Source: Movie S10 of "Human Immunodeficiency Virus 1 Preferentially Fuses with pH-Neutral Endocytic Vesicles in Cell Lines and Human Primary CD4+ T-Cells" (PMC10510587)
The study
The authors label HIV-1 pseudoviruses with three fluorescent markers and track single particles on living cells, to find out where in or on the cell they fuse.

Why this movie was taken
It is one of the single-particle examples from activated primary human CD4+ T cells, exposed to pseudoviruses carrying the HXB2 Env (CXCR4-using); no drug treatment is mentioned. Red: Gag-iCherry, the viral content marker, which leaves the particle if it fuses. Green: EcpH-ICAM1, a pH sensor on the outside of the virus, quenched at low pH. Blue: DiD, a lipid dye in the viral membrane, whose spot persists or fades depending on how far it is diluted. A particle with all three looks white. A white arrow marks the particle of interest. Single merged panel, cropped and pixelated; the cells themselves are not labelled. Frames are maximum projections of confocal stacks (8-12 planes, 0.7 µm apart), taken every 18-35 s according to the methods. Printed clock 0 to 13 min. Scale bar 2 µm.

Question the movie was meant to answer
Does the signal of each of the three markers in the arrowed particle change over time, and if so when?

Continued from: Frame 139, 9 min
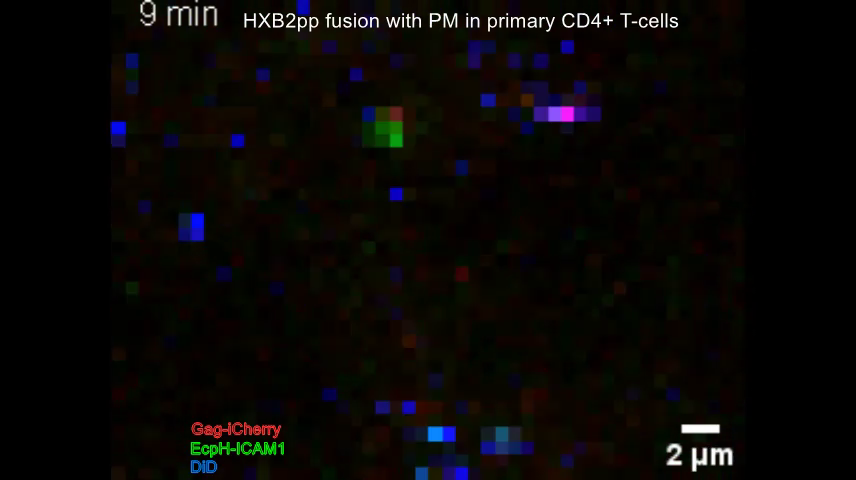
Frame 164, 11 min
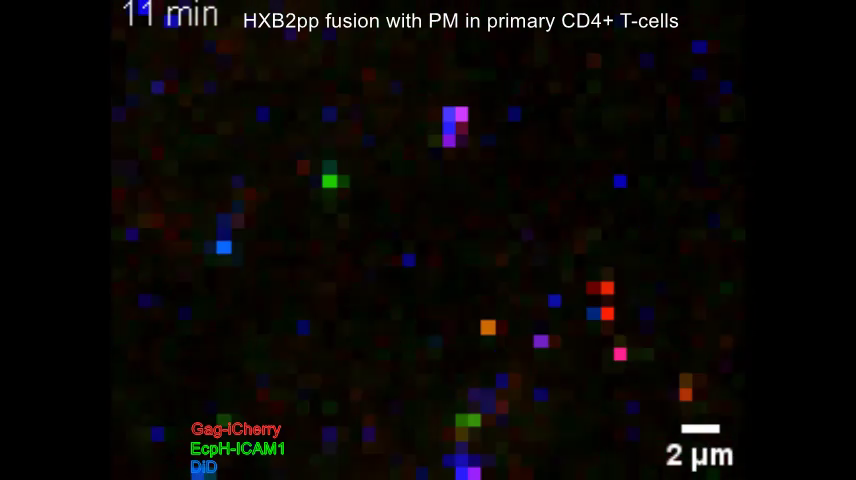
The arrowed virus remains a sensor spot without content: across these four time points almost no Gag-iCherry lies on it. The dim Gag-iCherry seen nearby, sometimes with DiD, stays about 1 to 1.5 µm away on the upper side and comes and goes, as a companion virus moving in depth would. By the end the main spot is almost only EcpH-ICAM1. EcpH-ICAM1 fell to about half for one time point, with some DiD on the spot, and then recovered, so it was not held in a lasting acidic compartment. In other cells, viruses can pass briefly through acidic endosomes and return to the surface (PMC4749635), but one dim reading is more simply a shift in depth.

In the last two steps the arrowed remnant, the upper Gag-iCherry and DiD virus and the DiD spot across the field moved first one way and then back, by roughly 1 to 3 µm, while DiD-rich material at the lower edge stayed in place. Shared cell movement is therefore likelier than stage drift, and little of this motion reports vesicle transport.

Several Gag-iCherry-rich particles, mostly with little DiD, have entered elsewhere, perhaps poorly labelled viruses or autofluorescent cell material.

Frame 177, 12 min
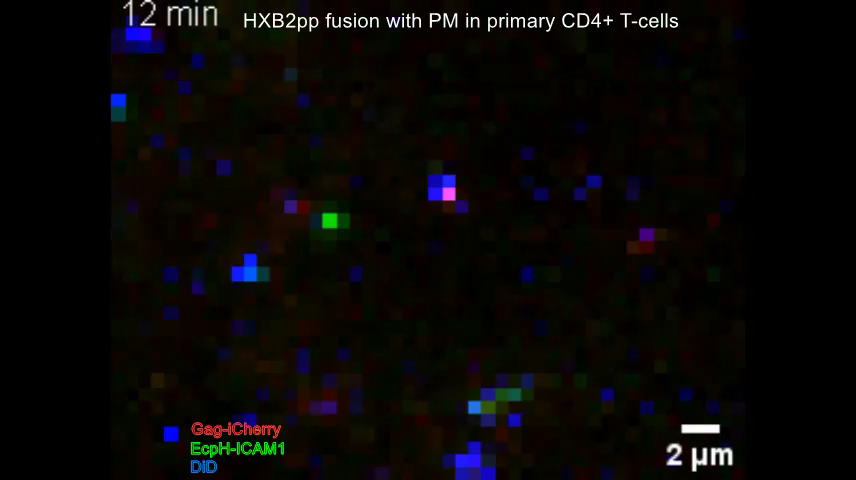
The arrowed virus holds its fused appearance: its main spot carries EcpH-ICAM1 with almost no Gag-iCherry and little DiD across three successive time points. This fits iCherry having escaped through a pore and viral lipid having thinned into the plasma membrane. The bright sensor shows that the spot is not in strong acid now.

A dim Gag-iCherry signal with some DiD, briefly with sensor too, stays about 1.5 to 2 µm away on the same side throughout. Channel jitter should not keep one side so steadily, so a second, unfused virus is probably travelling alongside, and it is the likely source of the Gag-iCherry seen beside the sensor earlier. A sensor-rich particle that never held much content is unlikely, since this one was followed from a bright three-marker state.

The upper Gag-iCherry and DiD virus and the left-hand DiD spot moved roughly the same way, by about 2 to 3.5 µm, again favouring shared cell movement. Most of the Gag-iCherry-rich particles have gone from view, probably out of the imaged volume.

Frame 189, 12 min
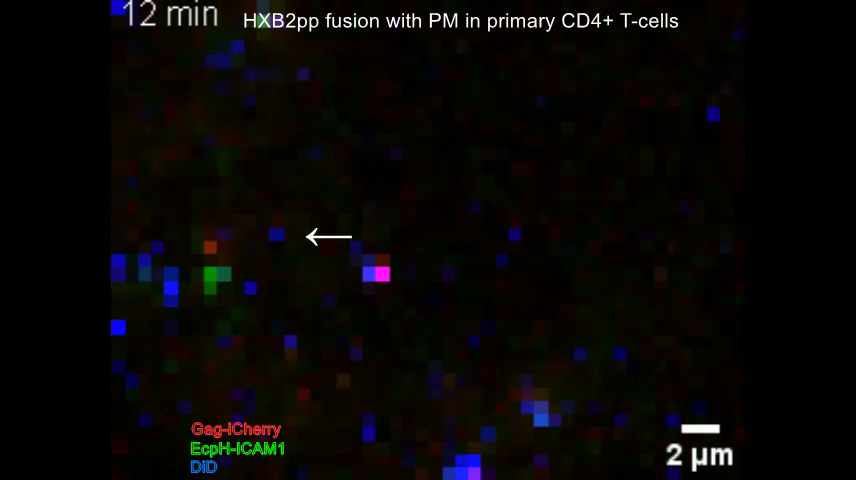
The fused reading of the arrowed virus holds over two more time points: its spot remains mainly EcpH-ICAM1, with no clear Gag-iCherry and little DiD. The authors' arrow, back once more, points to this sensor-only spot, so they also follow it as the particle of interest. The sensor was bright first, then dimmer and spread over a few pixels, which is within its earlier fluctuation and too brief to show acidification.

Gag-iCherry, now with a little sensor, still lies about 1.5 µm away on the upper side and travels along, supporting a second virus or fragment nearby rather than content returning.

The remnant moved about 2.5 µm, then about 4.5 µm. The left-hand DiD spot shifted in a similar direction, as did the upper Gag-iCherry and DiD virus, if it is the same one after being lost from view for one time point. A DiD spot at the lower edge barely moved, so these viruses are probably carried by one moving cell rather than by the stage. Activated human T cells crawl at about 5 µm/min on average, with much faster bursts (PMC3428288), which covers these steps.

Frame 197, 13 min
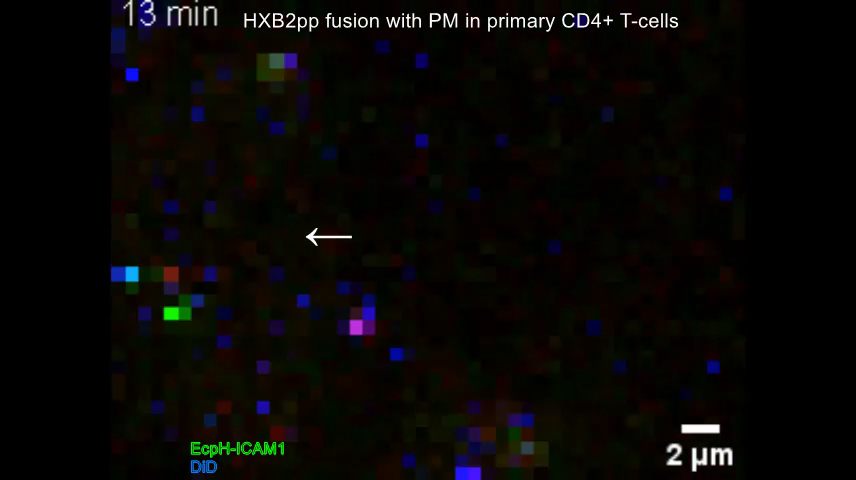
The arrowed virus still reads as fused at the end. Its EcpH-ICAM1 has brightened again with no Gag-iCherry, and content on the spot has stayed low ever since the loss near 6 min, about seven minutes, against earlier dips that lasted a single reading and removed only a quarter to a third. The bright sensor rules against strong acid now, and almost no DiD remains on the spot, so iCherry has probably escaped through a pore while viral lipid thinned into a large membrane, most simply the plasma membrane.

The neighbouring Gag-iCherry signal travelled along but now lies about 2 µm away, supporting a second virus. That neighbour blurred the readings between 7 and 9 min without restoring the lost content, so about 6 min remains the best time for the pore.

The Gag-iCherry and DiD virus to its right keeps both markers at about the levels it had early on, so bleaching or channel-wide fading is unlikely. It and the remnant moved nearly 3 µm in roughly the same direction while the lower-edge DiD spot barely shifted, consistent with carriage by one cell.

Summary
HIV-1 Env binds CD4 and CXCR4, then refolds to merge the viral and cell membranes. A pore lets Gag-iCherry escape, while EcpH-ICAM1 and DiD report acidity and lipid dilution. The arrowed virus carried all three markers from 0 to late in the 5th minute, with brief dips that recovered. Near 6 min, over about 50 s, Gag-iCherry on the sensor spot fell to near background and DiD fell with it, while EcpH-ICAM1 stayed bright with no dimming beforehand. A second particle with Gag-iCherry and DiD, already visible about 1.5 µm away before the loss, probably supplied the weak signal beside the sensor at 7 to 9 min. From then to 13 min the spot was almost purely EcpH-ICAM1. The probable outcome is content release and lipid dilution without prior acidification, consistent with plasma membrane fusion. The remnant and nearby viruses moved together late on while lower-edge DiD stayed put, so one migrating cell probably carried them.

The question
Yes for content and dye. Gag-iCherry around the spot averaged its full level until about 5 min, dropped near 6 min, stayed at less than half of that level from 6 to 9 min (mostly beside the sensor rather than on it), and was under a tenth by 11 to 13 min. DiD fell at the same time, to a little under half at 6 to 9 min and to noise level afterwards, though it is noisy and part of the intermediate signal probably belongs to the neighbour. EcpH-ICAM1 kept about 85% of its signal just after the loss and about two thirds at the end, with one reading at about half near 10 min that recovered, so no lasting acidification is seen. A nearby virus kept its Gag-iCherry and DiD to the end, which argues against bleaching. The loss of content alone could also come from a spontaneous leak, known for HIV-1 particles carrying this kind of sensor (PMC4749635); the accompanying DiD loss favours fusion. The unlabelled cell and the title's conclusion cannot confirm the site.

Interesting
First, EcpH-ICAM1 stayed compact for about seven minutes after the dye faded. LFA-1 on the T cell might hold it, but in the authors' movie of plasma membrane fusion in TZM-bl cells, which lack LFA-1 (PMC3435301), the sensor spot also stays compact and bright for over ten minutes after Gag-iCherry and DiD drop. So LFA-1 is probably not needed; a small pore that keeps the viral envelope from flattening into the cell, or slow protein diffusion, are alternatives. I am moderately confident that the sensor is retained, less so of why. Following a sensor with a shorter or lipid anchor would test this.

Second, a Gag-iCherry signal with variable DiD travelled about 1 to 2 µm from the sensor from before the loss to the end. Because it was there while the arrowed virus was still full, and keeps to one side afterwards, a second virus bound nearby is likelier than a retained fragment, with moderate to high confidence. Faster simultaneous-channel imaging with sparser virus would separate these.

Third, the virus travelled about 8 µm in about 75 s just before and during the loss, and ended about 25 µm from its start. Its path averages about 4 µm/min, in the range of crawling activated T cells (about 5 µm/min, PMC3428288), so the cell probably migrated with its viruses. I am moderately confident about carriage but not about where on the cell. A membrane label would show whether fusion favours the front or the rear.

